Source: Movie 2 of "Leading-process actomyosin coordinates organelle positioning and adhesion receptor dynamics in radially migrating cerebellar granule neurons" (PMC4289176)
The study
The authors film mouse cerebellar granule neurons migrating along glial fibres in culture, and test what actin and myosin II do in the positioning of organelles and cell contacts. The neurons come from 7-day-old mice and are nucleofected with fluorescent probes.

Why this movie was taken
It is part of the description of untreated neurons (no drug), filming F-actin and the Golgi together. Red is the actin-binding domain of utrophin fused to a fluorescent protein, which the authors use as a reporter of stable F-actin (TFP in the caption, RFP in the main text; shown in red either way). Green is GalNAcT2-YFP, a Golgi marker. Single panel; other labelled cells may be in the field. Spinning-disk confocal; the methods describe stacks of 13 sections over 10 µm. One frame every 3 min, 27 frames, about 1 h 18 min; the printed clock (h:min:s) runs from 00:25:03 to 01:43:07. Scale bar 10 µm.

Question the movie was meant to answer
How are F-actin and the Golgi distributed in the neuron over time, relative to each other and to any movement of the cell body?

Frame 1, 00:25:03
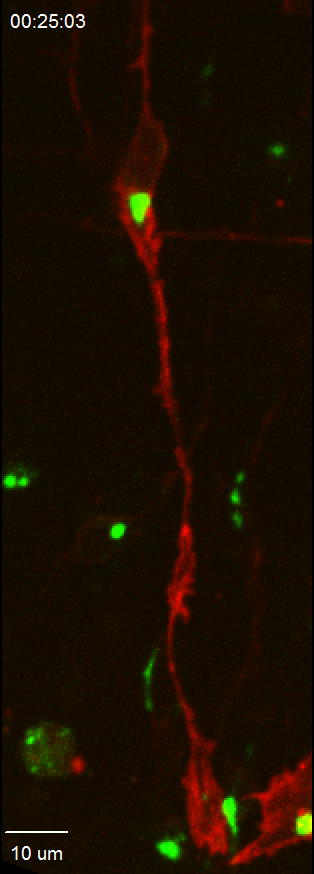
This granule neuron has a small soma, mostly filled by its nucleus, with a thin process at each pole; in culture such cells crawl along glial fibres, which are unlabelled here. In earlier work on these neurons, the centrosome and Golgi typically sit in front of the nucleus, and the soma advances in steps behind a leading process. Actomyosin is thought to supply force, but whether it pulls from the front, pushes from behind or works through adhesions has been debated. Filming the utrophin probe, which reports stable F-actin, with GalNAcT2 in the Golgi asks where actin lies as the organelle and soma move.

The neuron is already polarised. Its Golgi is one compact wedge pressed against one end of the dim, oval nuclear region and tapering into the thicker process, so that process is probably the leading one. F-actin is sparse around the nucleus but flanks the Golgi and fills the process base just ahead of it. It continues along the shaft to a ruffled swelling and a splayed, growth-cone-like ending, although that ending could belong partly to another cell. The opposite, probably trailing, process also contains F-actin. One frame cannot show whether the soma is moving or resting.

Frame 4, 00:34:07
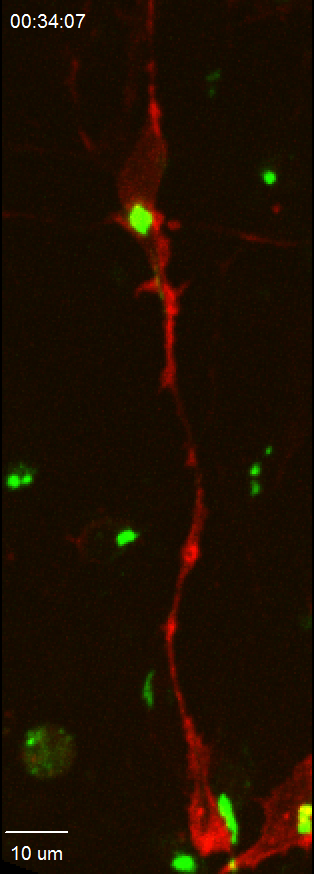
The neuron has begun a slow advance toward the process its Golgi faces, which supports calling that process leading. The Golgi body moved about 2 µm, all of it in the first 6 min, and then stopped. The dim nuclear region moved little more than 1 µm and stays in close contact behind, so the two appear coupled.

The Golgi also reshapes. Its wedge rounds up while a faint GalNAcT2-positive strand extends into the process, reaching about 4 µm ahead for the first 6 min. By the end it lies farther out, as a row of signal some 8-9 µm long that is separate from the main body and reaches about 12 µm ahead of it. A membrane tubule that broke off, or a train of carriers moving along microtubules, could look like this; microtubules are not labelled here.

F-actin ahead of the Golgi redistributes. The dense patch that filled the process base shifts down the shaft and sprouts lateral spikes, leaving a thinner base with F-actin mainly along one side. Some F-actin stays beside the Golgi, and it brightens where the trailing process joins the soma. Actin therefore lies both ahead and behind; the forward shift could reflect flow or local reassembly, and does not show which end supplies force.

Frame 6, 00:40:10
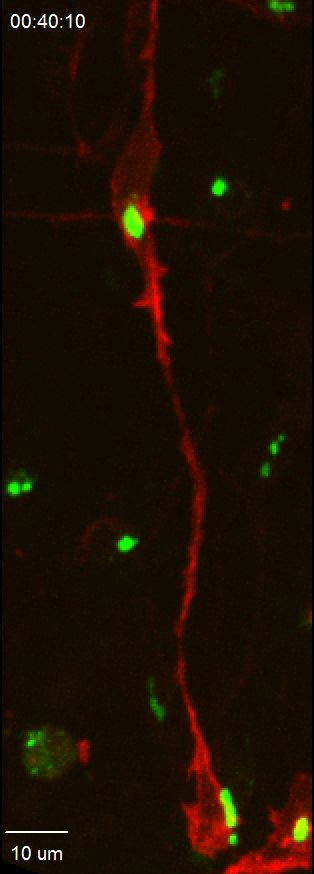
The soma is now nearly at rest. Its Golgi and the dim nuclear region advance by less than about 1 µm in 6 min, no more than nearby cells shift, so this looks like a pause between steps. The GalNAcT2 strand is gone within 3 min without the main Golgi body following it. It was therefore a short-lived tubule or a group of carriers, not the start of wholesale Golgi displacement. The Golgi stays compact and lengthens along the migration axis.

F-actin keeps remodelling during the pause. In the proximal leading process it consolidates into a longer, brighter strand, while the paired side spikes become uneven and one remains prominent. Farther along, F-actin swellings smooth out, probably through turnover or redistribution. The bright spot behind the soma fades, so there is no lasting rear accumulation here. F-actin strengthens beside the Golgi, although a thin process crossing there may contribute. Leading-process actin can evidently reorganise without immediate soma advance.

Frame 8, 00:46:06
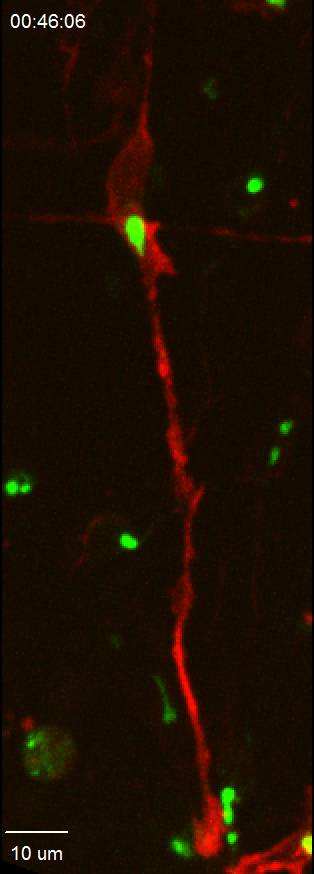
The Golgi is edging forward again, by about 1-2 µm in 6 min, while the nuclear region behind it shows little clear displacement. The organelle elongates and points into the leading process, as if drawn forward, though microtubule motors could shape it as well as actin. Faint GalNAcT2 puncta appear just ahead of it and are gone within 3 min, probably carriers or another brief tubule.

F-actin now concentrates closer to the Golgi. The spiked patch a few µm ahead gives way to a dense one-sided patch, then a broad, pointed protrusion beside and just ahead of the Golgi, while the shaft beyond thins. Rearward flow or local assembly could do this. The crossing process fades next to the soma while this F-actin persists, so much of it is probably the neuron's own.

Distally, F-actin strengthens along the shaft and the splayed ending becomes compact. At the opposite end, F-actin brightens again in the trailing process and is concentrated where that process joins the soma, although the process thins farther back. This is the second such brightening, and again the nucleus does not move with it, so actin at the rear junction is not by itself enough to push the soma.

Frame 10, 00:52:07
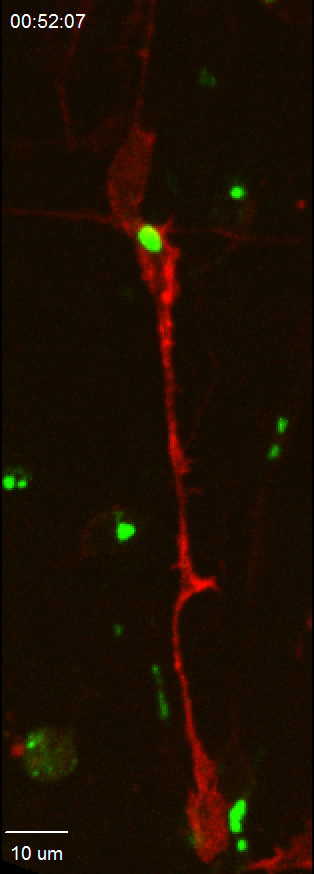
The Golgi keeps moving toward and into the process base while the nuclear region stays nearly still, so the organelle is beginning to separate from the nucleus, with a narrowed neck of soma between them. Its centre shifts about 2-3 µm, but much of this is sideways. The pointed front withdraws and the rear edge comes forward, so the Golgi rounds up; its earlier taper did not lead to sustained stretching.

F-actin reorganises just ahead of it. The one-sided protrusion folds into a bright strand along the proximal process. The base then widens into two F-actin-rich margins around a dimmer core, probably cortical actin around a path the Golgi could enter. Pulling by this actin and microtubule motors both remain possible.

Farther along, a mid-shaft swelling disappears and a sharp side branch appears about 12 µm more distally, where the shaft kinks, perhaps under lateral tension. The distal ending spreads again. The soma's rear becomes blunter and the trailing process thins, still without lasting rear F-actin accumulation.

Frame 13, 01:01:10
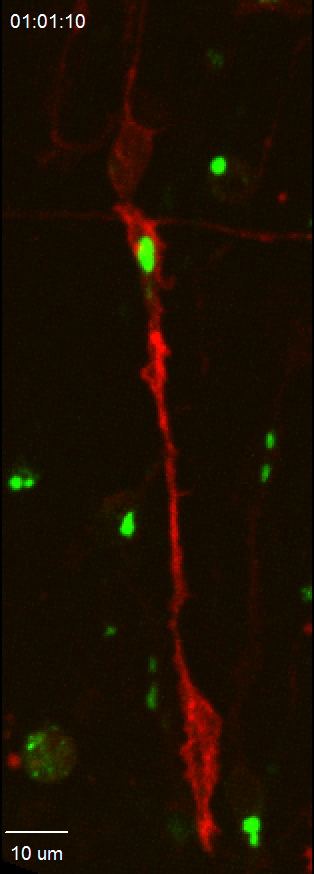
The Golgi resumes its advance without the nucleus. It rounds up and stays put for about 3 min, then stretches along the process and moves roughly 2-3 µm, fastest at the end. The nuclear region does not follow and may slip back about 1 µm, so their separation grows by several µm and the connection narrows to a thin, dim waist. This looks like the organelle-first phase of a two-step cycle, probably leaving the neck under tension.

F-actin now surrounds the Golgi and is densest between it and the nucleus, while the process just ahead becomes sparser. A dense swelling ahead disperses, and another forms farther along. Actin behind the Golgi could squeeze it forward or simply line the stretched neck. A faint GalNAcT2 signal just ahead again suggests a tubule or carriers, consistent with microtubule transport.

The distal side branch retracts and the shaft straightens, while the F-actin-rich ending broadens back toward the soma. F-actin still does not build up behind the nucleus.

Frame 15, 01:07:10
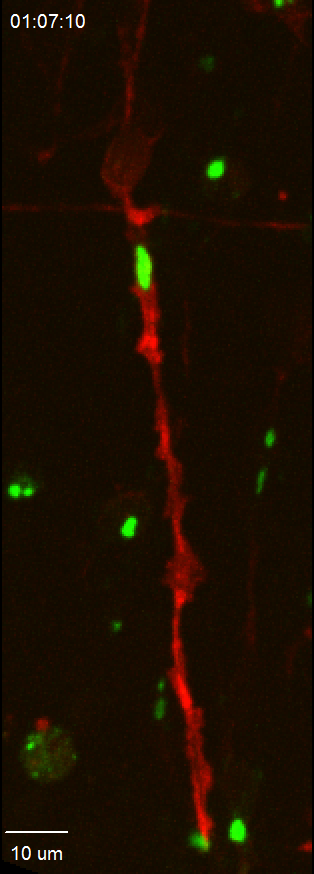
The neuron continues its organelle-first phase. The Golgi advances another 2 µm or so, mostly in the first 3 min, and lengthens along the process, while the front of the nuclear region does not advance. The nucleus becomes rounder and broader, and its rear edge is drawn in by 1-2 µm in the second 3 min. So the soma changes shape at the back without yet taking its own step through the narrow neck.

F-actin redistributes around the Golgi. The sheath beside it thins, the process base just ahead fills again, and a compact spot remains in the neck behind, where the crossing process may contribute. Actin thus brackets the Golgi, so either pulling from ahead or contraction behind is possible. The faint GalNAcT2 signal ahead vanishes within 3 min, again suggesting transient carriers or a tubule.

Distally, the broad ending narrows without its tip retracting, while ruffled bulges appear along the shaft, one becoming a prominent mid-shaft swelling. Rearward-moving actin or local assembly could explain this. At the other end, F-actin brightens briefly in the trailing process where it meets the soma and fades within 3 min, as the rear edge draws in. A brief contraction there is possible, but no dense cup forms behind the nucleus.

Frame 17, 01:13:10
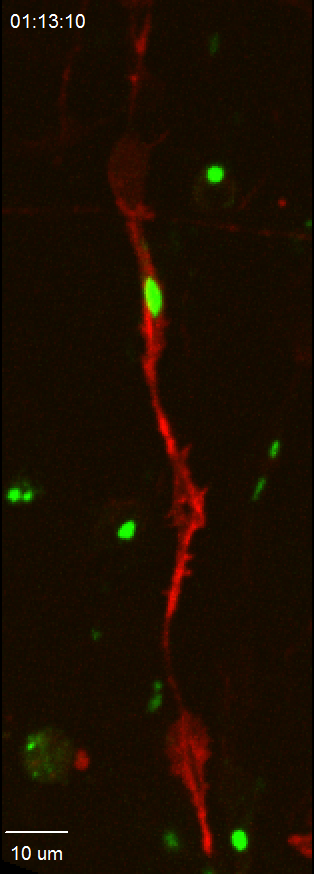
The nucleus deforms toward the neck while the Golgi still leads, without clearly travelling. The nuclear region, which had been rounding up, narrows, lengthens and tapers into the neck. It shifts forward only about 1 µm, mostly in the first 3 min and little more than neighbouring structures drift, so this may be the start of a step or only a change of shape. The Golgi moves nearly 5 µm, faster in the second half, widening its lead and shortening slightly.

The compact F-actin spot in the neck weakens, and a continuous F-actin-lined tube now joins soma to Golgi. F-actin stays dense beside and just ahead of the Golgi, while it fades in the trailing process behind the nucleus. This fits pulling from ahead, but does not exclude squeezing or microtubule motors. GalNAcT2 signal appears about 5-7 µm ahead of the Golgi and also in the neck behind; only the signal behind remains 3 min later, perhaps carriers.

A mid-shaft F-actin swelling now lies about 9 µm nearer the soma and becomes spiky. Halfway through, the new swelling and a bulge at the old place coexist, which favours local assembly over simple rearward transport of one patch. Beyond it, the shaft loses F-actin while the distal swelling broadens, its tip holding.

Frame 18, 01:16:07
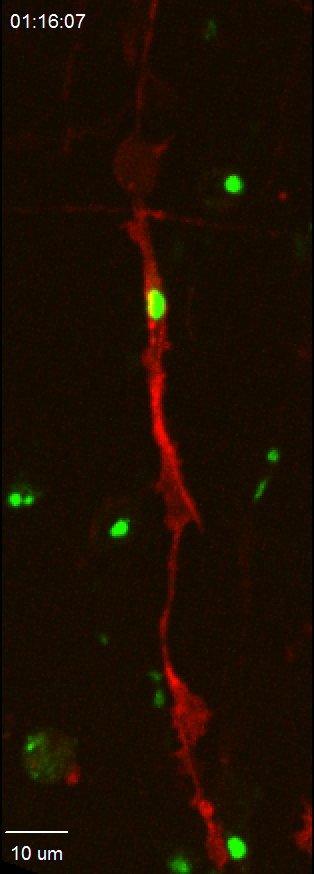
The nucleus does not enter the neck. Its region, tapered into the neck 3 min ago, is round again, with its front edge about 1-2 µm back and a thin, dim waist re-formed ahead of it. Its rear edge stays where it was, so the nucleus has shortened rather than moved back. The deformation has relaxed, perhaps because tension eased or something at the waist resisted entry.

The Golgi slows too. Its centre shifts only about 1 µm, mainly because its rear catches up as it becomes shorter and rounder, and it overlaps F-actin along one side.

In the leading process, F-actin concentrates into a thick strand starting several µm ahead of the Golgi. This continues as a one-sided cable into the mid-shaft swelling, which loses its spikes and ends in a single pointed branch, possibly an adhesion under tension. The shaft beyond thins, and the distal swelling shifts several µm toward the soma while the tip holds. Rearward flow or local reassembly could do this. Such strong actin ahead evidently does not guarantee immediate nuclear advance.

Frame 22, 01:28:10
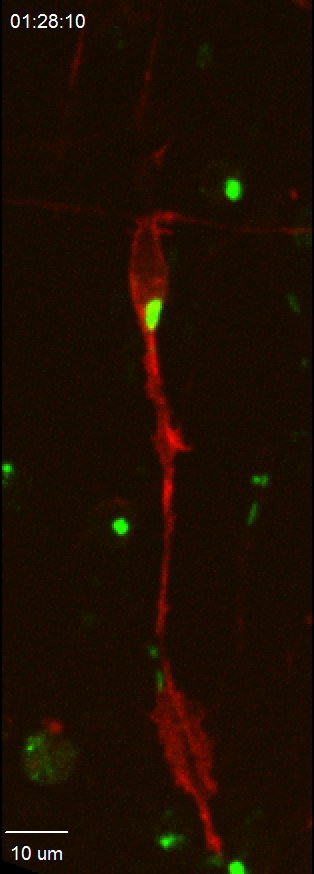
The neuron completes the second half of its two-step cycle: the nucleus catches up with the Golgi. After creeping forward about 2-3 µm in 6 min, the nuclear region lengthens into the neck, widening the former waist, then travels roughly 9-10 µm in the last 3 min, far more than neighbouring cells drift. The Golgi does not lead this step. It moves about 2-3 µm early on, then slips back about 1-1.5 µm toward the nucleus as the nucleus enters the neck, and holds there while the nucleus arrives directly behind it. The backward slip is little more than nearby structures shift, but the two organelles drawing together would be expected if the neck between them shortened.

F-actin in the neck roughly doubles, mainly along one side, just before the fast phase, then lines both flanks of the arriving soma. In the trailing process F-actin brightens a little at 01:19 and fades before the nucleus moves. The rear tapers into thin F-actin strands at the crossing process, possibly retraction fibres, without a dense cup behind the nucleus; a fragment also stays at the old soma site. This favours pulling along the neck or from ahead, though weak rear contraction remains possible.

In the leading process, the mid-shaft F-actin condenses into a spiky patch about 10 µm nearer the soma. The distal process dims at 01:25, perhaps by leaving the imaged depth, and 3 min later its swelling is broad, with the tip holding.

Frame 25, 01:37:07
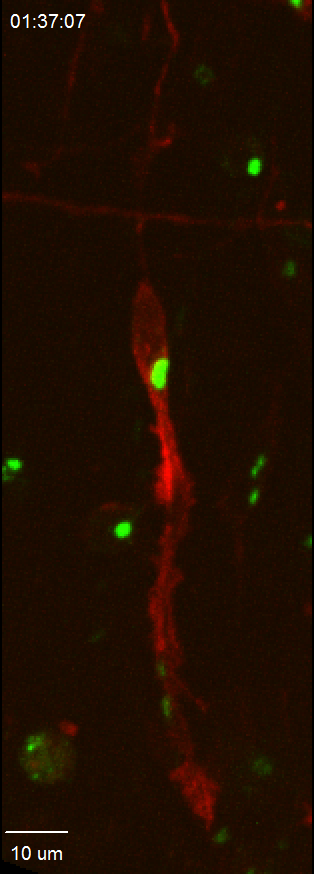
The neuron now advances as a unit, with Golgi and nucleus moving together rather than in the earlier organelle-first sequence. Both travel about 9 µm in 9 min, the Golgi accelerating, while a neighbouring cell shifts less than 1 µm. The Golgi stays pressed against the front of the nucleus, so translocation does not always require a visible separation. A small GalNAcT2-positive piece lies over the nucleus behind the main body at 01:34 and is gone 3 min later, so the Golgi still sheds or regains fragments as it travels.

At the rear, the soma's broad attachment at the crossing process is drawn into a taper, then a thin F-actin thread. No dense cup forms behind the nucleus. F-actin instead runs along one flank beside the Golgi and into the leading process, where a broad mid-shaft swelling condenses into a dense patch about 15 µm ahead. This suits traction from the front, though weak rear contraction remains possible.

Distally, the visible tip withdraws about 5 µm, all in the first 6 min, and the actin-rich swelling narrows. This weakens the earlier suggestion of firm anchorage there; adhesions along the shaft may carry the load instead. The whole far process then looks dim, as it did for one frame at 01:25, so this dimming may be the process leaving the imaged depth rather than F-actin moving toward the soma.

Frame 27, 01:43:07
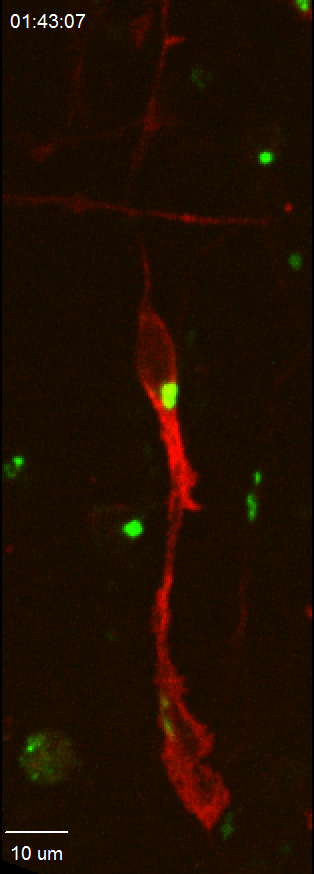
The neuron keeps advancing as a unit, but more slowly. Its Golgi moves about 2 µm along the process in the first 3 min and somewhat less in the next, still pressed against the nucleus. The soma's rear comes forward slightly farther, about 4-5 µm, so the cell body shortens a little. The trailing process stays a thin thread, with no F-actin cup behind the nucleus.

F-actin strengthens ahead. The mid-shaft patch first fans into a broad, two-edged veil, then condenses into a thick strand reaching back to the Golgi and one flank of the soma, with a single hooked side branch; the shaft beyond it thins. Contraction, rearward flow or local reassembly could do this.

Distally, the ending is bright again within 3 min, so the fading at 01:37 was not a lasting loss. It is now a broad, F-actin-rimmed, growth-cone-like structure, and its tip holds, so the earlier withdrawal did not continue. Across the movie, stable F-actin lies mainly around and ahead of the Golgi. This favours traction through the leading process, but strong actin there does not always bring fast movement, and force was not measured.

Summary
This granule neuron moves its Golgi and nucleus along a leading process rich in stable F-actin, sometimes in sequence and sometimes together. From 00:25 to 00:46 it makes small advances with pauses, while F-actin patches in the leading process form, spread and disperse. From about 00:46 the Golgi enters the process while the nucleus stays nearly still. Their centres, about 7 µm apart at the start, are roughly 22 µm apart from 01:16 to 01:22, joined by a thin neck. The nucleus deforms toward the neck at 01:10-01:13, relaxes, then covers 9-10 µm between about 01:25 and 01:28 to rejoin the Golgi, which meanwhile holds or slips slightly back toward it. Afterwards both advance together, fast until 01:37 and slower to 01:43. Overall each moves about 30 µm. Stable F-actin persists around and ahead of the Golgi, while the trailing side brightens only briefly and finally thins to a thread. This fits traction through the leading process, with the Golgi probably moved by actomyosin, microtubule motors or both.

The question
The movie answers the distribution question clearly for this one neuron, but the mechanism only partly. The Golgi stays in front of the nucleus throughout. F-actin is concentrated beside and ahead of it, extending far down the leading process, with little around the nucleus (00:25, 00:46, 01:43). F-actin also lines the neck between the separated organelles (01:07, 01:16) and strengthens there at 01:25, just before the fast nuclear step. Where the trailing process joins the soma, F-actin brightens for a few minutes at a time (00:31-00:34, 00:43-00:49, 01:04, weakly 01:19). None of these coincides with the large nuclear step, and no cup forms behind the nucleus. Reviews of this cell type likewise report no F-actin accumulation behind the nucleus and no detected pushing force there (PMC7490296). The link between actin and movement is loose: a thick strand lies ahead at 01:16 while the nucleus is stationary, although the soma later advances toward such actin. Neither force, myosin II nor microtubules were recorded, so pulling is favoured but weak rear contraction remains possible.

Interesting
1. The nucleus stalls near a crossing process while the Golgi passes, then later moves with the Golgi. The crossing process may delay the nucleus, but it is not needed for separation: in the companion film of an untreated neuron with Lifeact, the Golgi gets about 30 µm ahead of a rounded nucleus with no labelled crossing in view. Unlabelled obstacles remain possible; compare many neurons, or sever the crossing by laser.

2. The leading process shortens by roughly a third, from about 100 to 66 µm ahead of the Golgi, as the soma advances and the tip ends about 5 µm back. The neuron may draw its soma into an anchored process. The shortening is fairly certain, though another cell may overlap the early ending; the cause is not. In other work, cutting the leading process of granule neurons stopped the soma, and pulled moving neurons detached first at the cell body (PMC7490296), which fits. Imaging adhesion markers here would show where the anchor lies.

3. GalNAcT2-positive strands and puncta appear ahead of the Golgi. The first was seen for at least 6 min, reaching 4 and then 12 µm ahead; later ones mostly showed in single frames. They could be carriers supplying the leading process, or exploratory tubules. Confidence is moderate, since signal is faint; film faster with labelled microtubules, then inhibit dynein or kinesin.

